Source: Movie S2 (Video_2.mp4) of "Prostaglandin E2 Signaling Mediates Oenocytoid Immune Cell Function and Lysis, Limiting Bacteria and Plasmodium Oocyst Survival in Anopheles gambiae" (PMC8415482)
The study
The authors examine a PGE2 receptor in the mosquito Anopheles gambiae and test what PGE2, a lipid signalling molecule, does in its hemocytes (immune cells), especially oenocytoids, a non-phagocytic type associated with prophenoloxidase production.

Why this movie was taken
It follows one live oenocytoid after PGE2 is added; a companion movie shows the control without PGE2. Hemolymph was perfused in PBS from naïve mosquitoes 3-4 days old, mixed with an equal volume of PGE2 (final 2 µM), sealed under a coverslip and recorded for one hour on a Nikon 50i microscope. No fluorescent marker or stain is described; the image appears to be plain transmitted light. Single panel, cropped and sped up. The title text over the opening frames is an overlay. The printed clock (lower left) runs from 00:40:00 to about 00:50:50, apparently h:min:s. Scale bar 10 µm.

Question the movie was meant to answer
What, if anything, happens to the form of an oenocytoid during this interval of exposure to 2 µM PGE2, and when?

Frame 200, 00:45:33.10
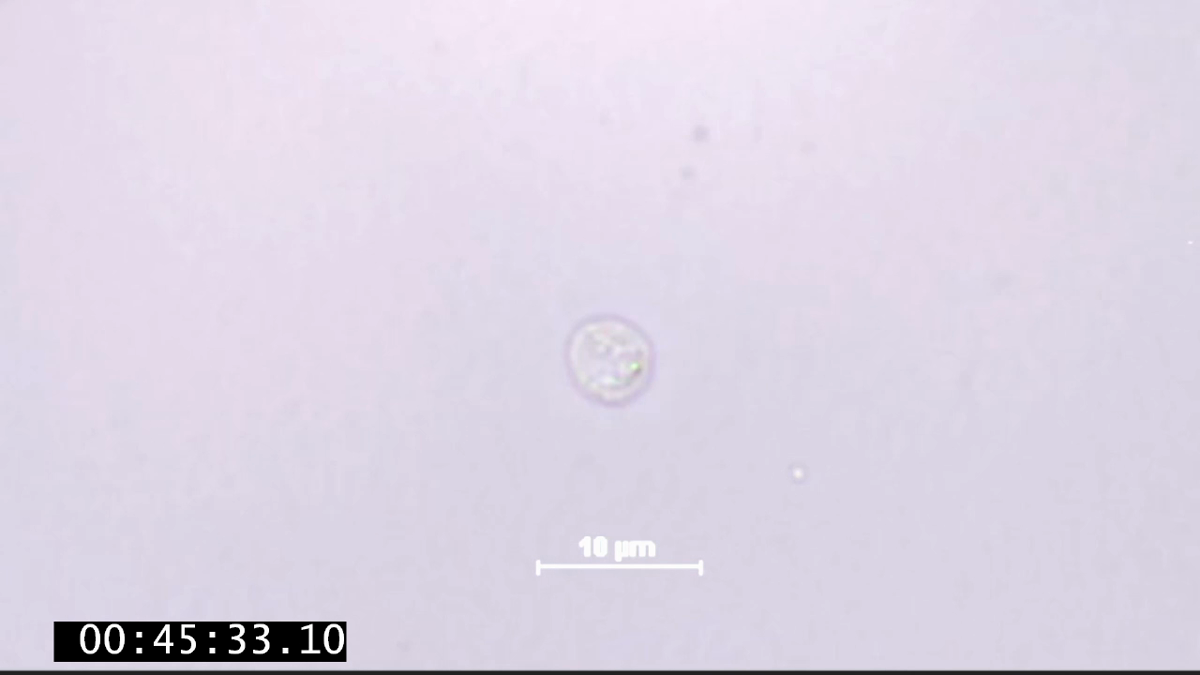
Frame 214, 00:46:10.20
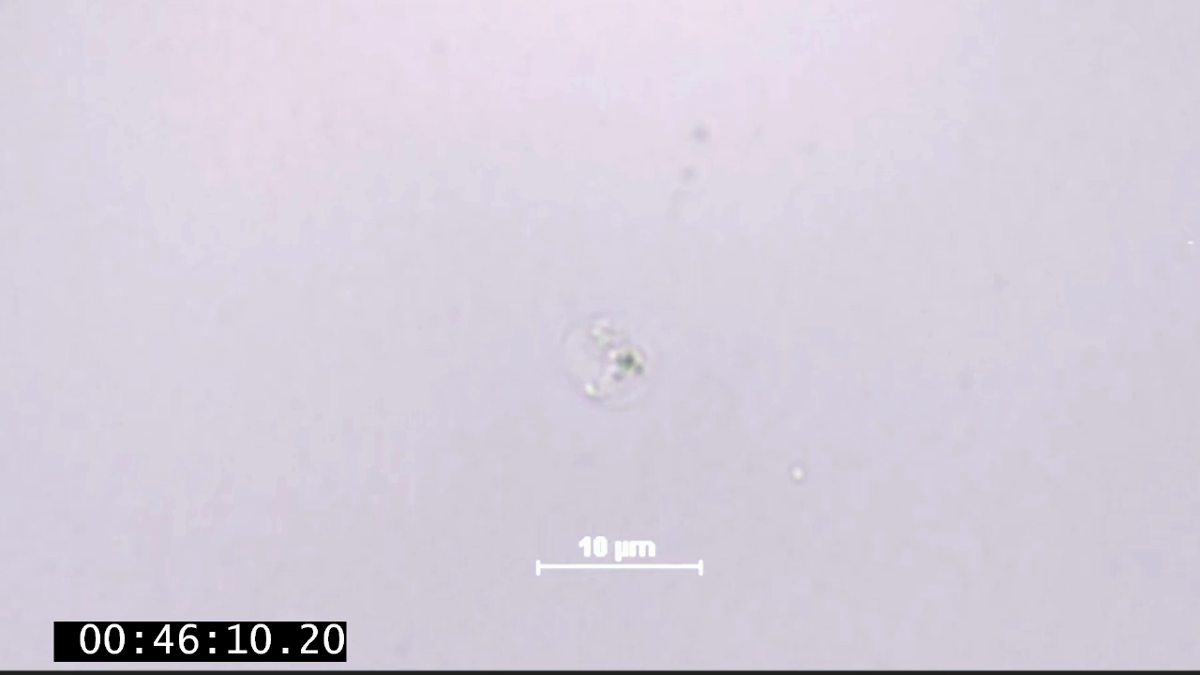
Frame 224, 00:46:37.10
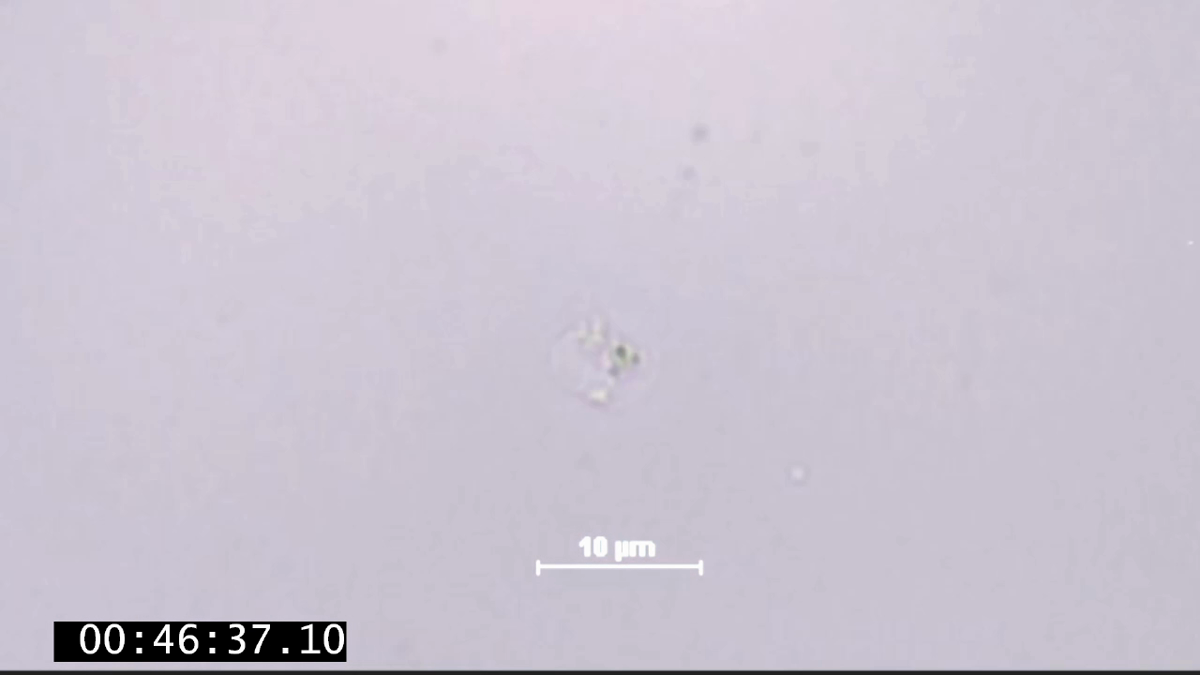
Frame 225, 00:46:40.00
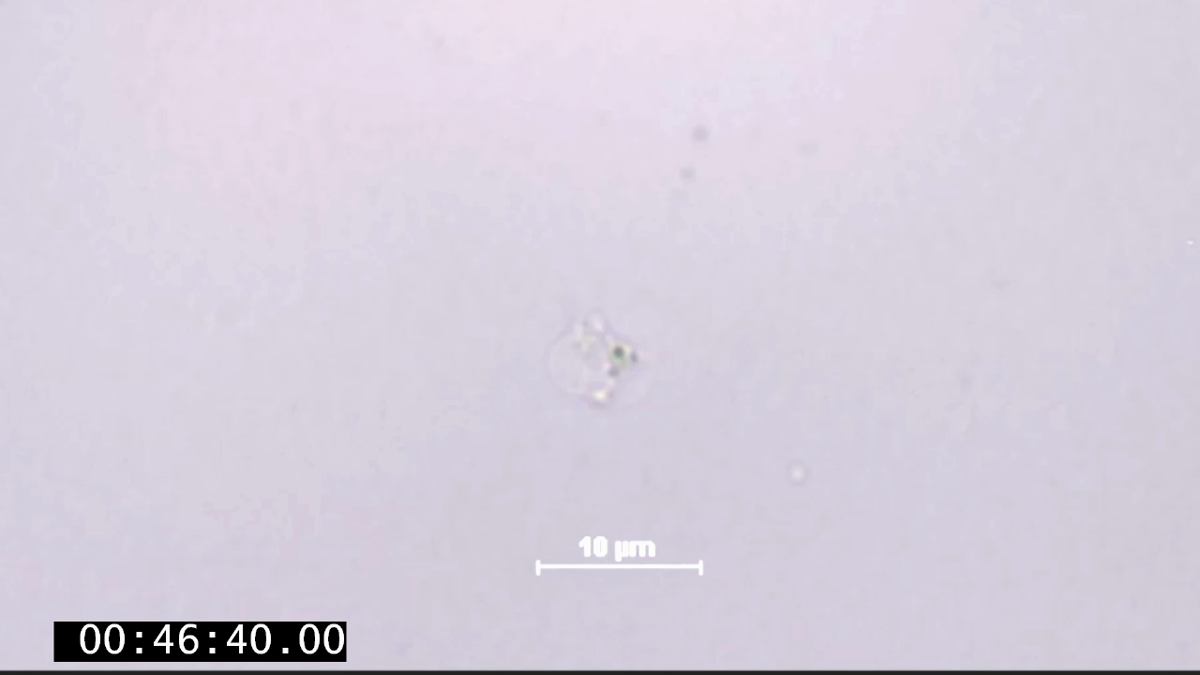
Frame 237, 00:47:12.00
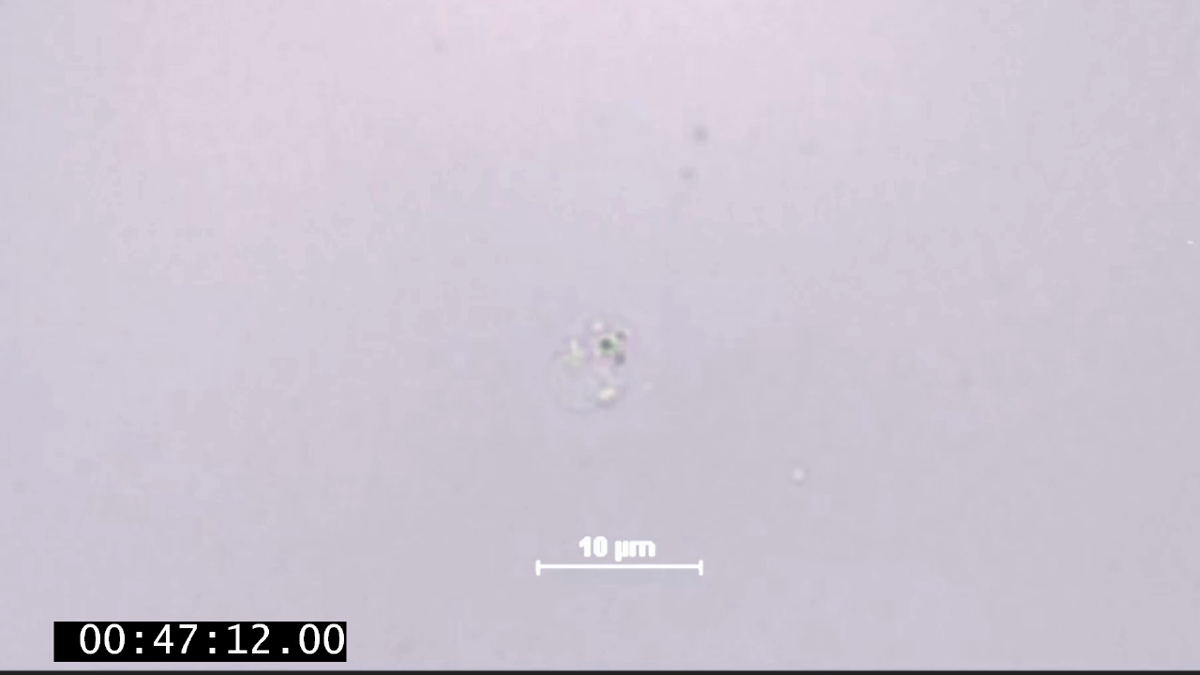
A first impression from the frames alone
Abrupt loss of dense cytoplasm without visible swelling or blebbing beforehand. Frames: the cell holds about 5.3-5.4 µm with a closed rim until about 00:45:54. It is paler at 00:45:57 and a faint ghost by 00:46:05. The outline widens by at most a few tenths of a micrometre, and only as the change starts. Established: osmotic or necrotic lysis usually balloons or blebs the cell first, and in a moth PGE2-stimulated oenocytoid lysis needs an ion cotransporter (PMC7912528), which predicts ion and water entry. Inference: the membrane may open suddenly through pores or a local breach, instead of bursting after slow swelling. The cell could still have swollen in height, which this view would miss.

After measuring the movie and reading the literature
Immune cell widens slightly, then empties in seconds
One mosquito immune cell filmed with prostaglandin E2 widened by about 2% over nearly four minutes and then lost most of its visible contents within about eight seconds, so the loss was abrupt but a small widening seems to have come first.

This rests on one cell. The abrupt collapse occurs in 1 of 3 PGE2-treated oenocytoids opened (S2, not S6 or S8), and the tests that would settle the mechanism, a membrane-impermeant dye and a 3D volume trace, cannot be run on this film.

The first reader claimed that the cell empties abruptly and that it does so without swelling first. The first claim holds for this cell. The second is not confirmed.

Rim contrast drifts down to 0.87 of its early value, then falls to 0.75, 0.40, 0.29 and 0.24 in successive frames 2.67 s apart. Granules flip from bright to dark and a faint closed outline remains. Specks keep their spacing and no frames repeat, so this is not an editing cut or zoom.

A small widening seems to come first. Registering the rim to an early average gives 2% growth between about 42:10 and 45:52, and 4.5% one frame later, while three quarters of the contrast remains. Artificial enlargements are recovered and the PBS cell S1 reaches only 0.4%. Radial profiles and circle fits agree. Against it, the green outline is flat through frames 140-185, red and blue show no widening (poorly tracked), and registration is almost flat in the last minute. About 0.1 µm of widening is therefore likely, not certain. The 12-15% ghost sizes rest on a very weak rim. I saw no bleb.

S6 and S8 come apart over minutes, though both look damaged from the start, so an earlier abrupt step could have been missed. S7, a receptor-silenced cell given only PBS, widens about 21% as its rim contrast falls from 0.126 to 0.051; bead spacing is steady to about 0.6%, but focus drifts and the late radius is noisy. S5 stays stable. Widening and fading can thus occur without PGE2, so the cause of death here is untested.

The best reading, at about 0.55, is modest osmotic swelling ending in sudden loss of the membrane barrier. It fits the moth model, in which PGE2 drives ion and water entry (PMC7912528). Macrophages in pyroptosis also swell, then rupture suddenly (PMC6294780), and their corpses keep organelles (PMC10611922). These are parallels, not evidence of shared machinery. Pores or a local tear at the final step remain possible.

The source paper already reports this rupture, with stills at 40 and 50 min in Fig. 5C and 0 and 10 min in Fig. 5F. The passages read give no kinetics or size and do not comment on the fading PBS cell. What is left as new is a timing and size trace of one cell.

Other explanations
1. Sudden pores or a local breach with essentially no prior swelling (first reader). Likelihood about 0.25. For: only 2% widening, nearly flat in the last minute; closed ghost outline; no blebs. Against: 4.5% widening at frame 208 while 75% of contrast remains, although at 2.67 s per frame this may already be the opening itself. The two readings can combine.
2. Optical shift: a paler or slightly refocused cell makes its rim appear farther out. Likelihood about 0.15 for the slow 2%, higher for the 12-15% ghost values. For: red, blue and part of the green outline measurements disagree with growth; residual rises. Against: most of the widening (1.018) comes while contrast is still 0.95; outer half-depth radius also moves, 46.5 to 47.5 px; specks show no trend.
3. Death from handling in PBS under a sealed coverslip rather than from PGE2 (a rival for the trigger, not the mode). Cannot be excluded for this cell. For: the S7 PBS cell widens and fades. Against: S1 and S5 stay stable.
4. Focus jump, splice or zoom as the whole cause of the collapse: below 0.03.

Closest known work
Nearest: PMC8415482 (source, opened): the same cell and its rupture, without kinetics or size.
PMC7912528 (review, opened): PGE2 causes oenocytoid lysis in the moth Spodoptera exigua through a Na-K-Cl cotransporter whose osmotic gradient pulls water in (primary work, Shrestha et al. 2015, not opened). Same trigger and cell class; no single-cell time course in the passages read.
PMC6294780 (opened): mouse macrophages in pyroptosis gain up to 50% or 30% volume, beginning about 13 min before rupture in one condition, then rupture suddenly. Same order of events; differs in cell, trigger, blebs and larger swelling.
PMC10611922 (opened): pyroptotic cells lose soluble protein but keep organelles and a membrane boundary, like the ghost here; differs in cell and pathway.
LEFT AS NEW: only the timing and size trace of one mosquito oenocytoid.

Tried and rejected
Circle fits after frame 209 jumped to internal structures and were not used. Red and blue outlines were irregular (up to 0.09) and not relied on, but they do not show widening; the green outline is flat over frames 140-185, when its irregularity also rose to about 0.05. A first registration run returned nothing and was rerun more lightly. Dark-pixel counts gave no clean onset: S8 declines gradually from 3813 to about 2000, S6 from about 4000 to 3500, while S5 fluctuates; S6 and S8 are therefore judged mainly by eye. In S7 the bead spacing rules out zoom, but bead size and contrast vary, so focus was drifting, and the late radius has jumps (39.3 to 36.7 to 38.7 px). Movies S3 and S4 (granulocytes) were not opened.

